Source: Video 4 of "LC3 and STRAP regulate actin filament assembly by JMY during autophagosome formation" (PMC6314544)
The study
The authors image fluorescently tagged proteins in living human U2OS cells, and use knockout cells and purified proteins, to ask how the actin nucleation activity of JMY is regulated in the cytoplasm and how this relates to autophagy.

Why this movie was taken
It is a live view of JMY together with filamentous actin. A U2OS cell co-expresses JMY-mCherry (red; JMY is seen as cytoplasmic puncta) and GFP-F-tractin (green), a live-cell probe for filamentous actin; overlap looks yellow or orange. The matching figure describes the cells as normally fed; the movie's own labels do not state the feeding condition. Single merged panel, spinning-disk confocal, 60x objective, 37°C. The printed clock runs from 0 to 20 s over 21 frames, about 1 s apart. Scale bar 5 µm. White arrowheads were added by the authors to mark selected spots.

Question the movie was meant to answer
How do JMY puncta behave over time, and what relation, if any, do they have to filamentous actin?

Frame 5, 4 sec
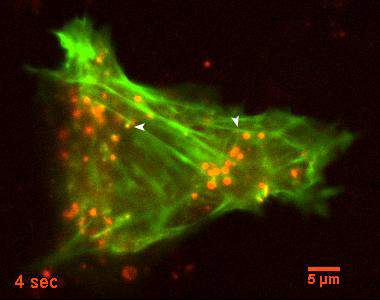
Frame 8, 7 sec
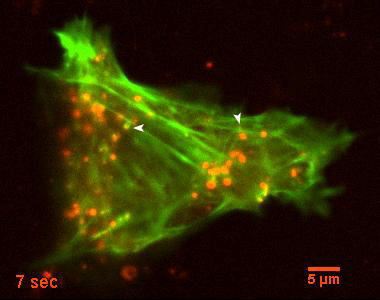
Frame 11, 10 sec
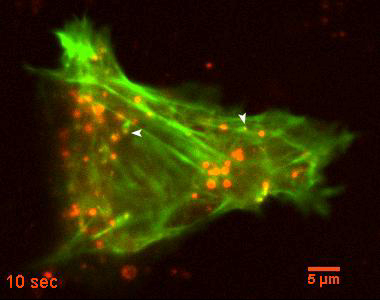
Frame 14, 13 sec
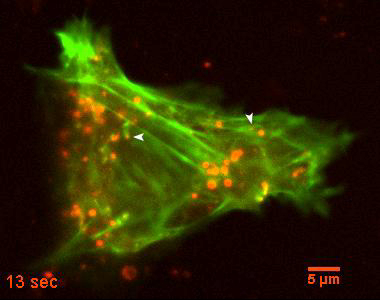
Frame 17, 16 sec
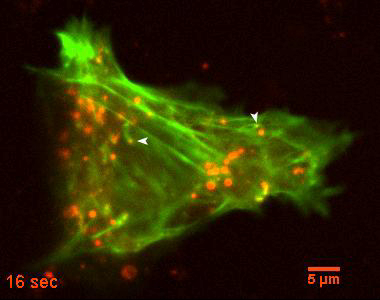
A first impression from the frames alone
Actin output at a small JMY spot jumps when it meets a cable and a large JMY body. Seen: the spot travels with only a faint strand until 7 s. At 8 s it reaches the cable while a large JMY body overlaps it. F-tractin then brightens abruptly, a streak remains after the body leaves, and JMY at the spot is clearer afterwards. Inference: the contact may switch on or boost nucleation. It could hand over JMY or membrane, or the cable's filaments could serve as mother filaments for Arp2/3, which is known to branch from existing filaments. The cable and body arrive within about a second of each other, so this movie cannot separate them. A focus change or coincidence is possible from one event.

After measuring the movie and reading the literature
Actin surge at a JMY spot, cause untested
In one event in one cell, a small JMY spot slowed at an actin cable, gained actin mainly as a large JMY body swept past about three seconds later, and left with an actin tail, but one of two marked spots gained actin with no large body clearly touching it, so contact is not shown to be the cause.

The needed tests, many encounters aligned to contact in unmerged 3D data and labelling of JMY on the large bodies, cannot be run here. What follows is one event in one cell.

JMY promotes actin assembly, and some JMY puncta move on actin tails. The first reader saw actin output at a small JMY spot jump when it met a cable and a large JMY body.

The gain is real. Over the same pixels, with body light masked, green rises from 46 at frame 7 to 59, 80 and 103 by frame 10, against a 95th percentile of 41 at static points. Frame 9 depends on the mask, but frame 10 does not. A streak remains after the body leaves. Drift and flicker do not explain it.

Two details change. The arrivals can be separated: the spot reaches the cable at frames 4-5 and slows from 0.32 to 0.14 um/s, and the body overlaps it only at frames 8-9. The rise takes about three frames. My first draft said actin rose before the body came; the new test weakens this, because the spot carried 24-37 units before the cable, and its overlay on the cable could give the values up to frame 6. The clear gain thus does coincide with the body, as does a roughly doubled JMY signal, although focus and compression could contribute.

Coincidence is not cause. Of two large bodies beside a cable, neither alone produced a streak. The other marked spot gained at least as much green with the nearest bright large body 14-16 px away, though a smaller JMY body lay beside it. When the spot later passed a second body, same-pixel green rose only modestly, although local contrast rose more. That passage involved no slowing, which counts against my preferred reading. A cell-wide count, 9 of 19 brightenings near large bodies, is confounded by clustering.

I favour ordinary variation of an actin comet at an obstacle, with the body passing by chance, at about 45%. Mother filaments from the cable, an imaging contribution, and a boost by the body remain open.

The paper shows this cell in Fig. 2A but not this event. Its Fig. 1D shows a small motile JMY vesicle fusing with a JMY/STRAP vesicle and stopping, the opposite outcome; Fig. S3 shows a JMY comet along an ER tubule. Pulsing actin-driven beads are known. Videos 3, 5 and 6 give no usable test. Eight abstract searches found no contact-boosted JMY comets.

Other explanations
1. Focus, overlay or bleed-through as main cause (about 20%). For: JMY and actin brighten together; body light enters green; frame 9 depends on the mask; body 1 brightness varies. Against: gain at frame 10 is robust to masks of 5-8 px, the streak lasts >8 s after the body leaves, global G is stable.
2. Cable filaments act as mother filaments for Arp2/3 (about 20%). For: the gain follows cable arrival; the paper's CK666 result shows motility needs Arp2/3. Against: the clear gain is 3-5 s after arrival; the spot already had a faint strand and moved at 0.32 um/s before the cable; n=1.
3. The large body boosts the spot, by JMY, membrane or otherwise (about 15%). For: coincidence at frames 8-10; JMY step; 9 of 19 detected brightening events lie within 10 px of a large body against 20% of random cell pixels, though confounded by JMY clustering. Against: the second passage (body 2) changes same-pixel green only from 69-75 to 80-90, although the gain over local surroundings is larger (50-57 to 102); 0 of 2 bodies alone; spot 1; body fits are saturated and unstable, so no loss is shown; the source paper's Fig. 1D shows a motile JMY/LC3 vesicle fusing with a JMY/STRAP vesicle and becoming nonmotile, the opposite outcome.

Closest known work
Nearest, opened: PMC6314544, same movie; JMY comets, saltatory puncta, and a small-to-large JMY vesicle encounter that ends in fusion and arrest (Fig. 1D). Left as new: one encounter without arrest, with an actin gain near contact. PMC2738636 (opened, passages): actin builds around beads, which break out and move smoothly or in pulses; in vitro, 5 um beads, slower. PMC3281059 (opened, passages): WCA-coated particles, shells, comet initiation; cites Achard 2010 on primers (not opened). PMC4532831 (opened, passages): JMY nucleates actin at autophagosomes; no comet passage found. PMC10514467 and PMC4775215: abstracts only (mother filament requirement; yeast vesicles on cables). No paper found with JMY comets boosted by contact, in 8 abstract searches.

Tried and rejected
My own first claim that actin clearly rose before the body arrived: weakened by the same-pixel test, since a faint comet on a cable could give the early values. Drift, flicker, duplicate frames. Bleed-through as sole cause. Cell-wide event count: confounded. JMY loss from body 1: saturated, inconclusive. Video 5: unvalidated.

